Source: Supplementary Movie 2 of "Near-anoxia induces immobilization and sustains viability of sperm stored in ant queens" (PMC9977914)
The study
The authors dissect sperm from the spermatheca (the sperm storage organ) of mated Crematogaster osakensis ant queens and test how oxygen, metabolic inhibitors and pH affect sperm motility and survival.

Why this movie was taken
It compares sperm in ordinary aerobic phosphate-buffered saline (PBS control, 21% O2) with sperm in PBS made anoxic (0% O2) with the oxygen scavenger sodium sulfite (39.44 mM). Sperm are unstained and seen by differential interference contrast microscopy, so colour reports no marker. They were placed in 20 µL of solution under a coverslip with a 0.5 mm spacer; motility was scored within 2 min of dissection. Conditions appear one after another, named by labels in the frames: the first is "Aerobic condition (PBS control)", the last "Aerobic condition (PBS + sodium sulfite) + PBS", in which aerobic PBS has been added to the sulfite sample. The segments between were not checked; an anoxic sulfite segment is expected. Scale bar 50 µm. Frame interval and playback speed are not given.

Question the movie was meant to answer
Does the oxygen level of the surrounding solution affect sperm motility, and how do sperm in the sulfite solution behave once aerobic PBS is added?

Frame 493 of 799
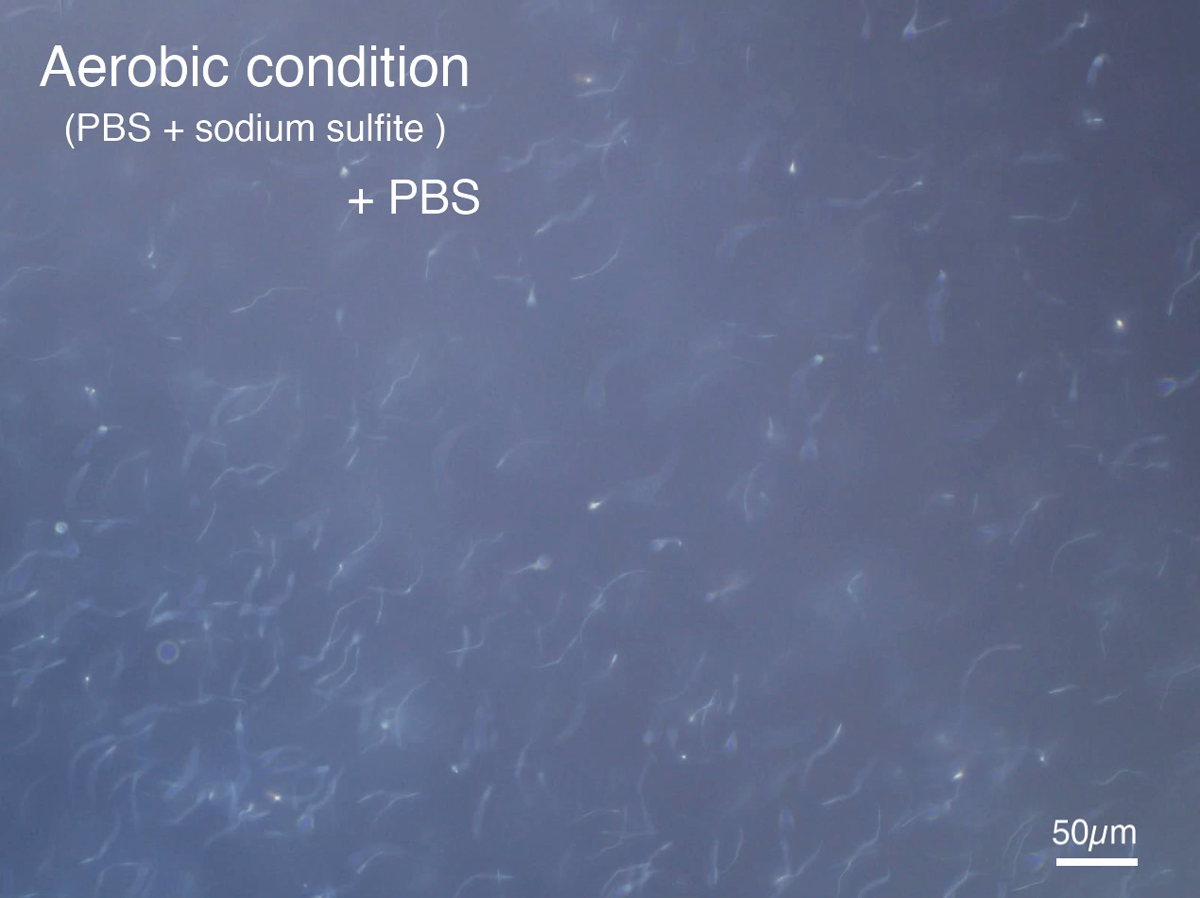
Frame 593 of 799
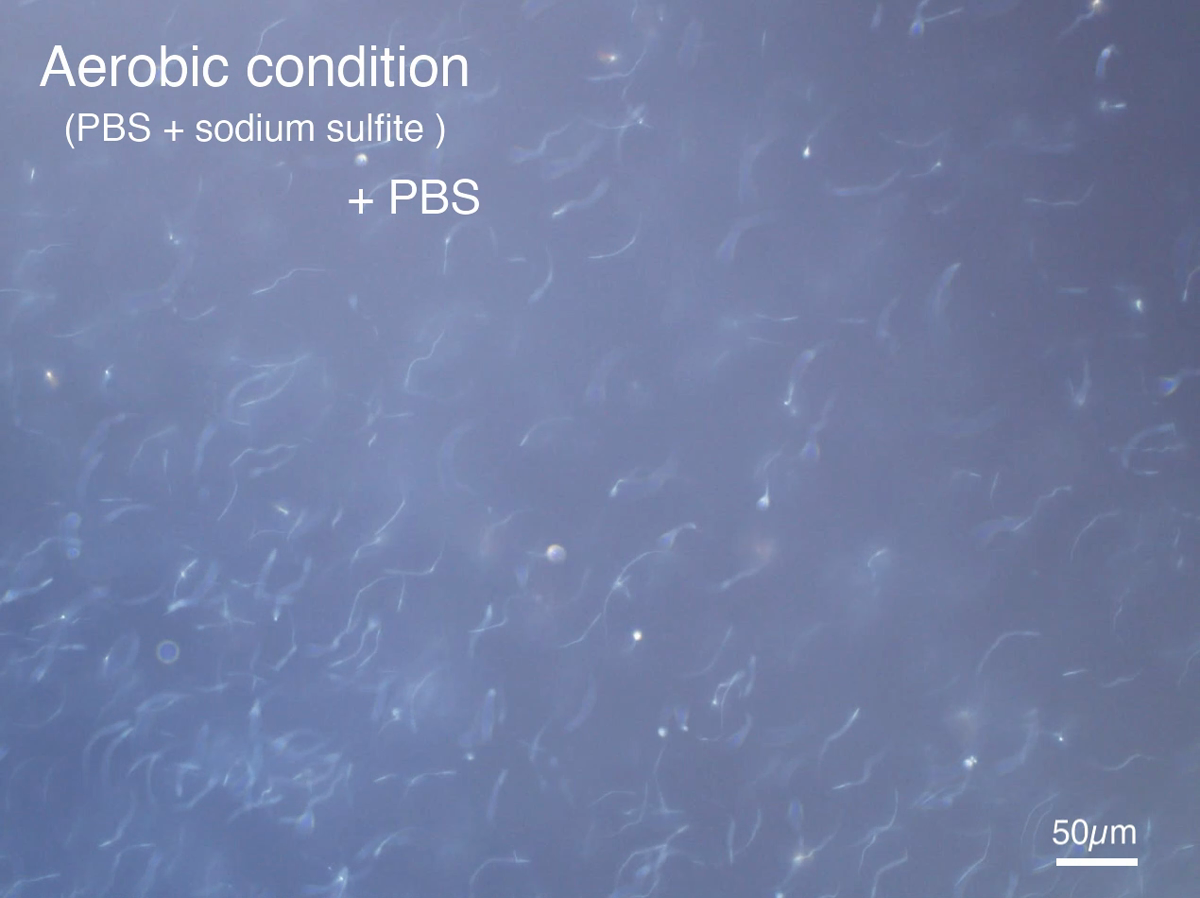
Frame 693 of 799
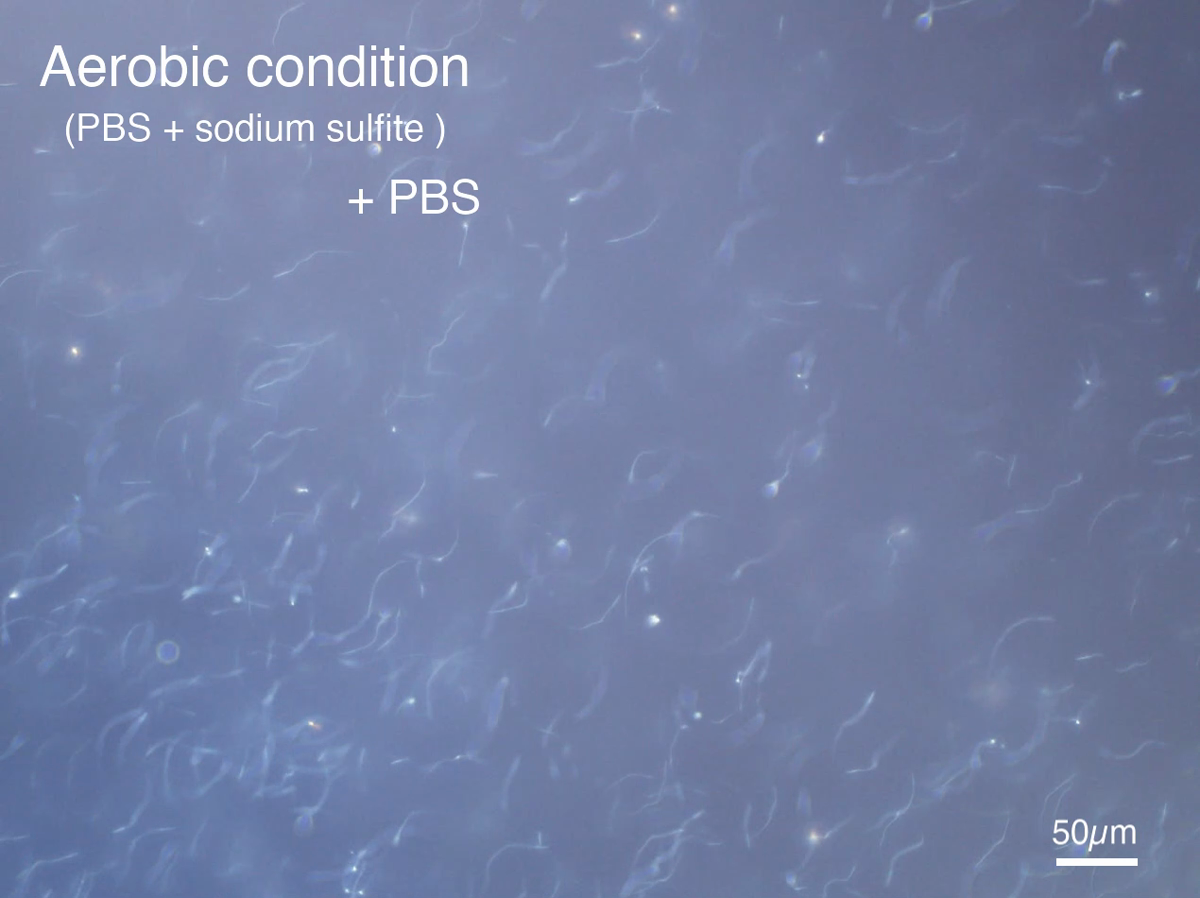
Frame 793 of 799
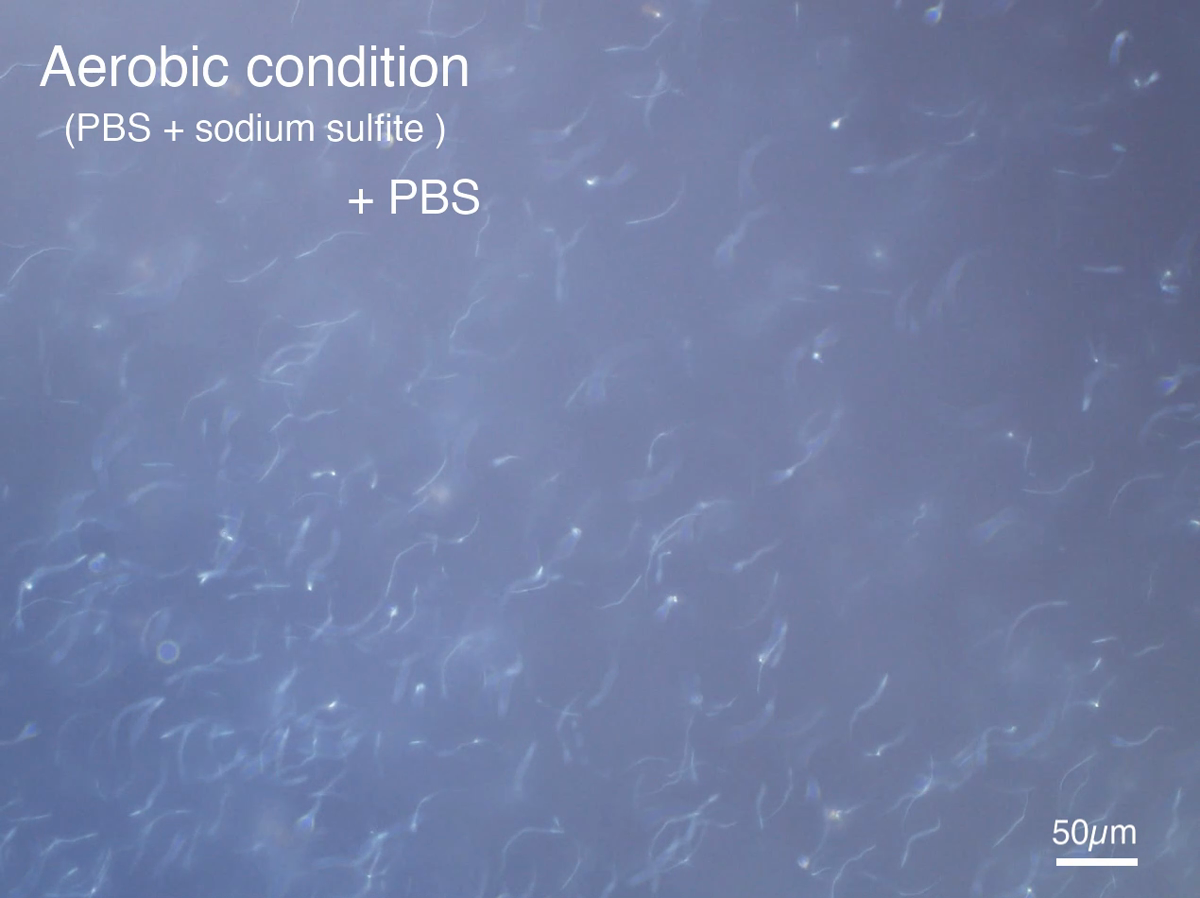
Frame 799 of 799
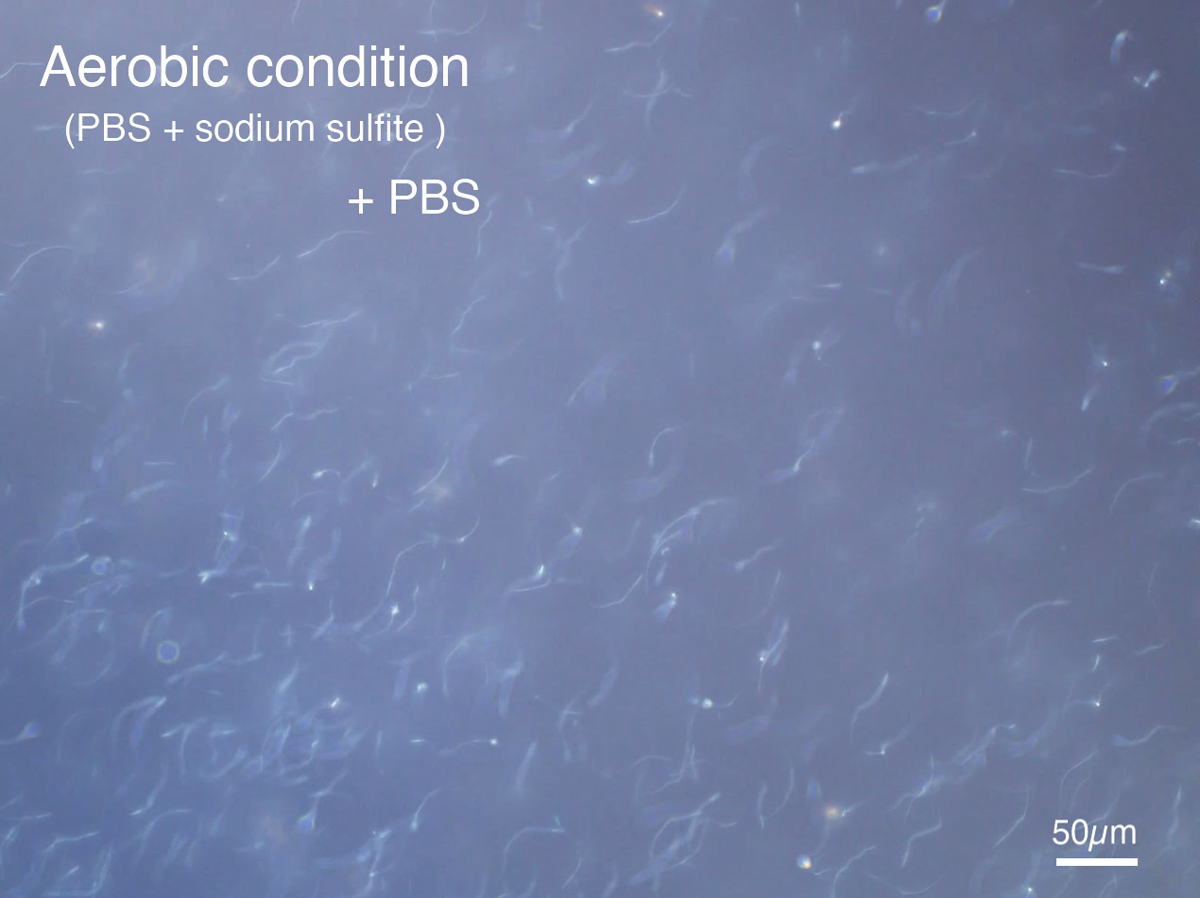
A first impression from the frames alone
Possible double wave: a large slow or fixed bend carrying a small fast wave. Seen: some tails hold a large arc for hundreds of frames, the notes record a bright patch creeping along one such arc (775-787), other tails are ribbon-like along a curved axis, and slow strokes recur every 10-30 frames. Established knowledge: sperm of several insects carry two waves at once, a large slow one and a small fast one. Inference: ant sperm may do the same, with the ribbon as the fast wave and the arc or slow stroke as the large one. This would reconcile tails that look fixed with cells that are active, and could help explain why beating makes no visible headway. It would also mean that scoring motility by shape change undercounts active cells.

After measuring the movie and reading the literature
Second tail wave not found in ant sperm
In the four re-oxygenated ant sperm tails that could be traced, one repeating bend was seen running along each tail and no second wave was established, while the broad ribbons look more like out-of-focus tails than a fast beat.

The question was whether re-oxygenated ant sperm carry two waves at once, as Culex sperm do. The things the reader saw are largely there. The double wave is not supported, but the decisive tests (known exposure, every frame, a focus series) cannot be run on this file.

The long arc is real. Followed in its own moving frame it holds its shape for 300 frames. Its radius and brightness change only over about 160 file frames. A planted in-plane wave of 0.12 µm would have been found. Within those limits this one tail is quiet; a purely out-of-plane or exposure-blurred wave is not excluded.

Other tails are plainly beating. In three, a bright spot runs along the tail and starts again every 11-18 file frames, with wavelengths of 13-25 µm. A fourth, in focus, shows the wave as sideways displacement, slower (36-45 frames) and about 1 µm in amplitude. So 4 of 4 traced tails show a travelling bend; they were picked for clarity and say nothing about how common it is. The recurring 'slow stroke' has the same period range. The detector finds nothing in the anoxic strip and activity in both aerobic segments.

A second wave was sought. In 3 of 3 tails one fundamental with harmonics holds 84-89% of the band power, though the harmonic windows cover up to 45% of that band, so the test is weak. Against a clean single wave: several of the 25 patch spectra have more than one peak not in simple ratio, perhaps from overlapping cells; P1 changes its rate; the fourth tail has a faint, unstable faster component.

The ribbon is similar in width to the running spot of the same cell, though 25% wider in P2. One optical blur would give this. Tails are wider after re-aeration than in anoxia, which defocus and beat blur would both produce. I infer defocus and do not claim it shown.

What survives is modest: one travelling bend on an axis that may stay curved (radius 16-37 µm in three tails), as in an ordinary asymmetric or helical beat. Rolling and aliasing remain open. The reader's ideas on headway and on undercounted motility were not tested.

The paper scores motility by eye; Figure 2 plots only scores, and no waveform appears in the text read. Figures 1 and 3-7 were not opened. The nearest paper opened is PMC9934393 on Culex.

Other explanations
1. True double wave, the fast one blurred into the ribbon by the exposure: about 10%. For: ribbons, wider tails after re-aeration, multi-line patches, the weak 0.20-0.28 component in H. Against: spot and ribbon widths similar, quiet thin arc, no stable second line in the traced tails. Not excluded.
2. Fixed mean bend plus one wave (asymmetric beat): part of the favoured account; axis radii about 37, 16, 35 µm. This is what remains of the reader's title. A fixed bend is not a second wave.
3. Rolling or rotating helical tail as main cause of the running spot: about 15%. For: a rotating helix projects as a travelling wave. Nothing here decides against it.
4. Aliasing of a faster beat: about 7%. Against: rates differ by cell, spots are compact, harmonics present. Not excluded.
5. Stage vibration or drift: rejected for the traced tails, as rates differ between cells and drift was removed. In H the tracker steps peak at 0.047-0.054, the wave's own rate, so tracking follows the wave and its amplitude is approximate.
6. Two overlapping sperm behind the multi-line patches: possible, not tested.
Remainder, about 8%: none of these.

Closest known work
Nearest opened: PMC9934393 (passages), Culex sperm: 'a low amplitude, short wavelength wave superimposed upon a high amplitude, long wavelength', plus a single helical waveform, citing earlier work on mosquito and other insects. Same: insect sperm; a single helical mode is compatible with what is seen here. Differs: no double wave was established here. Left as new: only a rough single-wave description (13-26 µm, 11-45 file frames) in four Crematogaster sperm.
PMC5134051 (opened, passages): Acromyrmex ant sperm motility, velocity, linearity; no waveform in the passages read.
PMC3098850 (opened, passages): Drosophila beat frequency rises in the uterus; no double wave in the passages read.
Not opened, abstract openings only: PMC5865361 (ant sperm speed); PMC5680276, PMC8249298 and PMC4354980, asymmetric, three-dimensional or rolling beats in mammals.

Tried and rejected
A pooled 0.17 cycles/kept-frame peak proved to be several cells near that value. Tail H's possible 0.28 line was split by windows: weak and unstable. Speed-up with time: P1 rises, P2 falls, and 27 patches in each half give medians 0.107 and 0.093, many at the band edge, so no trend is claimed. Tracking locked to the caption in D and ran into edges or blur in F and G; not used. A check ran out of memory, a check crashed, a check gave no output; redone in 14, 16, 30-31.

